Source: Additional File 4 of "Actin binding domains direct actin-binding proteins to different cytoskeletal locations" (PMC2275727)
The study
The authors fuse GFP to two proteins that cross-link actin filaments, filamin and α-actinin, or to only their actin-binding domains. They film where these probes lie in living Dictyostelium discoideum cells during growth, fluid uptake and chemotaxis.

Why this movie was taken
It belongs to the part on cells moving after starvation. Wild-type AX2 cells expressing full-length filamin fused to GFP (GFP-FLN) were kept in starvation buffer for 6-8 h, so that they respond to the chemoattractant cAMP, and were filmed early in streaming. Two views of the same field are shown side by side: left, a transmitted-light image (DIC, according to the methods); right, GFP-FLN fluorescence in a single confocal plane, where brighter means more probe. The methods give 5-8 s between images for live imaging in general; the interval between the 9 frames of this file is not stated. No clock or scale bar is visible.

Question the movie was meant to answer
Where is GFP-filamin in a starved, moving cell, and does its distribution change as the cell moves and changes shape?

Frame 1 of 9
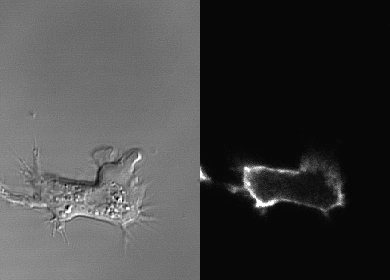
A starved Dictyostelium cell crawls by assembling actin into protrusions at its front while a cross-linked, myosin-containing cortex under the membrane holds its shape and retracts its rear. Filamin is a dimer with an actin-binding domain on each subunit, so it can tie filaments into an elastic network; cAMP normally biases where new protrusions form. GFP-FLN reports where that cross-linker lies, and the experiment asks whether it stays put or redistributes as the cell moves.

At this moment the cell is elongated and probably polarized, although one frame cannot prove its direction. Thin, granule-free lobes extend from the end farther from its neighbour, indicating active protrusion, and fine spikes, filopodia or retraction fibres, radiate from its corners. A slender strand runs from the opposite end toward another cell, as in early streaming, though it could be a trailing tether.

GFP-FLN is concentrated in the cortex and low in the granule-filled interior. The cortex is brightest at the strand-bearing end and its corners, thinner along the flanks, and the lobes carry only diffuse signal. This suggests that filamin is enriched in the rear cortex, but lobes lying partly outside the confocal plane would also look faint.

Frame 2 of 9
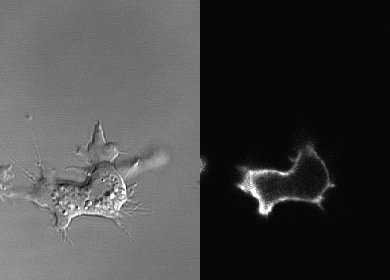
The cell is turning: it builds a new front from the side of its leading end while that end's old margin withdraws. Granule-filled cytoplasm has moved into the base of the former lobes, bending the body, and a thin, granule-free pointed pseudopod now projects beyond it. A second, blurred projection has probably lifted off the substrate. New actin assembly at the pseudopods, with cortical contraction elsewhere, would explain this.

GFP-FLN remains rich at the opposite end, where it now fills a broader band and a bright knob at one corner. Granules have drawn back from this end, so its cortex is probably contracting and bunching up; added filamin recruitment could look similar. The pointed pseudopod has almost no signal, though it may lie partly outside the confocal plane. Where cytoplasm has filled the lobe base, the earlier diffuse signal has given way to a thin cortical line. Filamin therefore follows the reshaped cortex yet stays weighted toward the presumed rear, which still bears the strand.

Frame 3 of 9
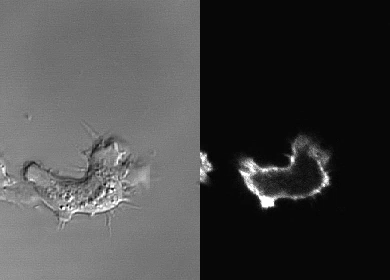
The cell is remodelling both ends at once. At the turning end, the pointed pseudopod has been replaced by a broader, rounded lobe that granules are beginning to enter, while the old outer corner has withdrawn into a smooth curve. The opposite end has put out a blunt, granule-free lobe beside the strand, so calling that whole end the rear was too simple.

GFP-FLN is diffuse and moderate in the turning-end lobe. In the new blunt lobe it is dense and mesh-like at the base but falls almost to background in the outer third. The lobe has probably grown out from cortex that was already filamin-rich, leaving that network behind its tip, although a tip lifted above the confocal plane would look the same. The cortex has brightened where the outer corner withdrew, and the knob is now a compact, intensely bright block as its projection shortens. Both fit filamin gathering where cortex contracts and retracts, but the cell interior has brightened as well, so a focus shift probably accounts for part of the gain. The strand still carries little signal along its middle and has broadened near the neighbour, whose own edge is filamin-rich, so it may be the neighbour's protrusion rather than this cell's tether.

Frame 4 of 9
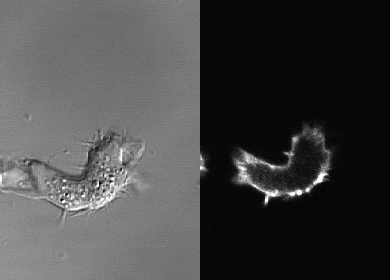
The cell keeps advancing at its turning end while it pulls in the outer flank, most of all at the corner that carried the bright block, so its crescent tightens. The turning end has extended and granules have filled its base. The blunt lobe at the other end has stopped advancing; it is the neighbour that has closed the gap, pushing a broad, granule-free sheet along the line of the former strand until it meets this cell. The strand was therefore more likely the neighbour's protrusion than a tether.

GFP-FLN has shifted its peak to the outer flank. The bright block has collapsed to a short spike, probably a retraction fibre, and the flank beyond it now carries intense beads and a bright patch at its spiky corner. Actomyosin contraction probably gathers cross-linked cortex there, perhaps around adhesions left as the membrane withdraws; folding of the membrane could also produce beads. In the stalled lobe, filamin has spread outward to the edge as two slightly dimmer tufts, so it fills a protrusion that was dark at its tip while it grew, unless the tip has simply settled into focus. The neighbour's advancing sheet is almost dark beyond its base, and the turning tip remains diffuse. The best candidate for the retracting side is now this flank, rather than the strand-bearing end as first suggested.

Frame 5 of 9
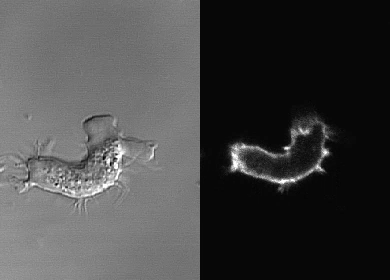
The cell now has a clear leading end. It has pushed out two broad, granule-free pseudopods from the turning end, probably by rapid actin assembly, while protrusion at the neighbour-facing end has stalled. There the neighbour's sheet has withdrawn, leaving thin strands, and this cell's edge has become squared and spiky with almost no net advance.

GFP-FLN has redistributed with this change. The two dim tufts at the neighbour-facing end have condensed into a bright cortical band, probably as the lobe's network consolidates or contracts. The beads on the outer flank have resolved into a smoother line as that flank moved inward, so they were transient; only spikes, probably retraction fibres, remain bright. The new pseudopods carry faint signal, but a bright arc crosses the base of one, perhaps old cortex left behind as the membrane advanced, although a fold could look similar. The flank was therefore not a fixed rear: filamin-rich cortex shifts as local activity changes.

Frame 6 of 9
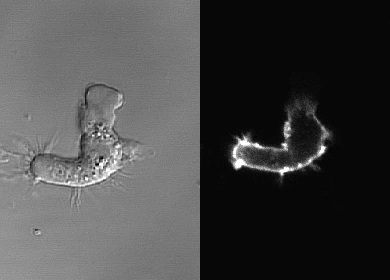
The cell has committed to one of its two competing pseudopods. The winner has lengthened sharply and granules are streaming into its base, while the other has shrunk to a wrinkled remnant on the outer flank. The body is following: the outer flank has moved inward, leaving long spikes that are probably retraction fibres, and the neighbour-facing end has narrowed and rounded. That end is taking on the form of a rear, but its tip has not yet drawn in.

GFP-FLN already matches this polarity. It has condensed into a sharp, intense rim with bright corners around the neighbour-facing end, so filamin concentrates there before the tip visibly retracts. Small bright spots have reappeared along the retracting flank, as expected if contraction compacts cross-linked cortex. The advancing pseudopod has only a faint haze, fading toward its tip, though part may lie outside the focal plane. The arc across its base has gone as granules passed through, supporting old cortex that was then dismantled. A thick, patchy band now lines the inner side of the pseudopod's base, perhaps a remnant of that cortex or a membrane fold. The dying pseudopod has gained only modest signal at its base.

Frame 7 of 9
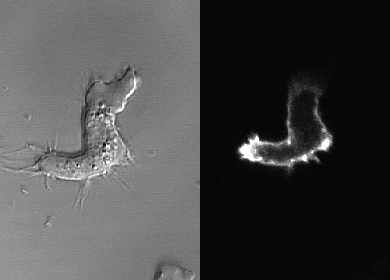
The cell is now hauling in its rear while its front pushes on, so the polarity established earlier is being turned into movement of the body. The neighbour-facing end has tapered and drawn inward, leaving long strands that are probably retraction fibres still attached to the substrate. Granules have advanced into the pseudopod's base, and its granule-free tip has extended further and veered toward the outer side.

GFP-FLN has collapsed from a rim into a solid, intense cap at the rear. Actomyosin contraction probably packs cross-linked cortex into a shrinking end, although new recruitment or surface folding could add to the brightness. The losing pseudopod has been absorbed into a blunt corner, where filamin is now strongly concentrated, so its modest gain earlier was only the start. The patchy inner band has thinned to a fine cortical line, showing that it was transient. The advancing pseudopod has only a basal haze, its tip being nearly dark, with focus still a caveat.

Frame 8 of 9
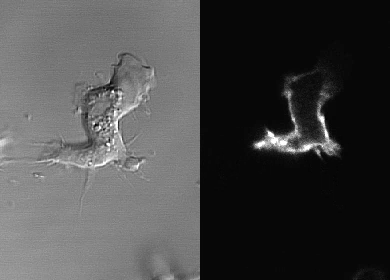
The cell is emptying its rear into its front. Granules have left much of the neighbour-facing arm and packed into the body, while the arm has shortened and thinned to a nearly clear taper. Rear contraction probably drives this flow, helped by the pseudopod opening space ahead. That pseudopod keeps extending toward the outer side. Its inner shoulder has stopped advancing, and granules have filled it up to a straight edge.

GFP-FLN at the rear has changed from a solid cap into separate bright clumps in a diffuse mesh spanning the arm, probably because the two cortices have come together as cytoplasm left; partial disassembly or a focus shift could contribute. The stalled shoulder has gained a thin filamin line where there was haze, whereas the extending tip is almost dark. The blunt outer corner has pushed out a small, granule-free lobe, and its intense patch has given way to moderate, mesh-like signal, so it was not purely a retraction site. The adjoining flank has straightened and brightened, consistent with cortex under tension.

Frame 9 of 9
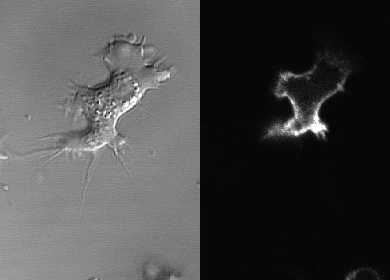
The cell is pulling its whole rear toward the front, and its front is dividing again. Granules have moved into the base of the former pseudopod, which now ends in two granule-free lobes, one straight ahead and one toward the outer side. The neighbour-facing arm has shortened, leaving more long strands that are probably retraction fibres, and both flanks curve inward, as expected for cortex under tension between attached corners.

GFP-FLN has shifted its peak within the rear. The small lobe at the blunt outer corner has withdrawn, and its mesh has condensed into an intense, spiky patch, so filamin gathered there again as protrusion gave way to retraction. The arm's bright clumps have faded into diffuse mesh, through disassembly, redistribution or a focus shift. The new lobes carry only faint haze, while granule-filled regions behind them are bounded by a thin filamin line. Across the movie, filamin stays cortical but redistributes with local activity, usually peaking where the cell retracts; focus still limits judgement of the tips.

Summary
A crawling Dictyostelium cell pushes out actin-rich pseudopods while its cortex resists and contracts elsewhere. Filamin can cross-link that cortex into an elastic network. No interval is given for this file; at the general 5-8 s, nine frames would span 40-64 s. The true interval may be longer, because pseudopods are wholly replaced between neighbouring frames, whereas starved cells elsewhere grow one for about 13 s and start a new one about every 15 s (PMC2668753).

In frames 1-3 the cell turned and then protruded from both ends, with GFP-FLN in the cortex and brightest toward the neighbour. In frame 4 the neighbour's sheet reached the cell's stalled lobe, while the outer flank pulled in and took over the peak as bright beads. By frame 5 two pseudopods led. One won in frame 6 and the cytoplasm followed; filamin condensed into a rim around the opposite end, which then drew in as the rear with an intense cap (frame 7). In frames 8-9 that arm emptied and faded to a mesh, the outer rear corner became brightest, and the front split into two lobes. Contraction probably drove the retraction, but myosin was not imaged.

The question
GFP-filamin lies mainly in the cortex, is low in the granule-filled interior, and is usually strongest where the cell retracts or is about to. It does redistribute: the peak moves from the neighbour-facing end (1-3) to the flank (4), to the rear rim and cap (6-7), then to the outer corner (9). Growing pseudopods carry only haze that fades to background at the tip; even the blunt lobe of frame 3 was filamin-rich at its base but nearly dark in its outer third. From frame 6 to 7 the rear grows brighter as its area shrinks by about a third, without a rise in its summed signal, which favours packing of existing cortex; clipping of the brightest patches limits this estimate.

The movie answers clearly that filamin is cortical and dynamic, but only partly that it is rear-enriched. It follows one cell in one plane, without a volume or membrane control, so focus, folding and thickness could alter brightness. The paper's two-probe movie agrees: one probe lines the rear and sides while the other marks the front, and its caption text names the rear one filamin, though its title gives the opposite colours. A later paper reads this study as showing that filamin's actin-binding domain binds the cortex but not protruding pseudopods, and suggests that it may, like myosin, prefer particular filament structures (PMC3192770). The movie does not show what filamin does.

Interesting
1. A filamin arc crosses the base of a new pseudopod (frame 5) and disappears as granules enter (frame 6). The membrane may have advanced beyond old cortex, as in a bleb, where a new cortex forms and the old one is degraded (PMC12699424). Confidence is low to moderate, since a fold could look alike. Test: image a membrane marker, an actin probe and GFP-FLN together in fast z-stacks.

2. The neighbour-facing lobe is dark at its tip when it appears (frame 3). Filamin then spreads to its edge as it stalls against the neighbour's sheet (frame 4), and condenses there (5-6) before the end retracts (7). Filamin may mark the switch from growth to retraction, and contact may trigger it. Confidence is low to moderate for the sequence, because focus could shift, and low for contact, as the cell was already turning. Test: score many stalling lobes in z-stacks, with and without contact.

3. Long retraction fibres (frames 7 and 9) show little filamin beyond their bases, although a short spike in frame 4 was bright. Filamin may stay with the cortical mesh and be left out of long, thin fibres. Confidence is low to moderate, because thin or out-of-focus fibres would look dim. Test: compare filamin with actin and membrane markers by TIRF.

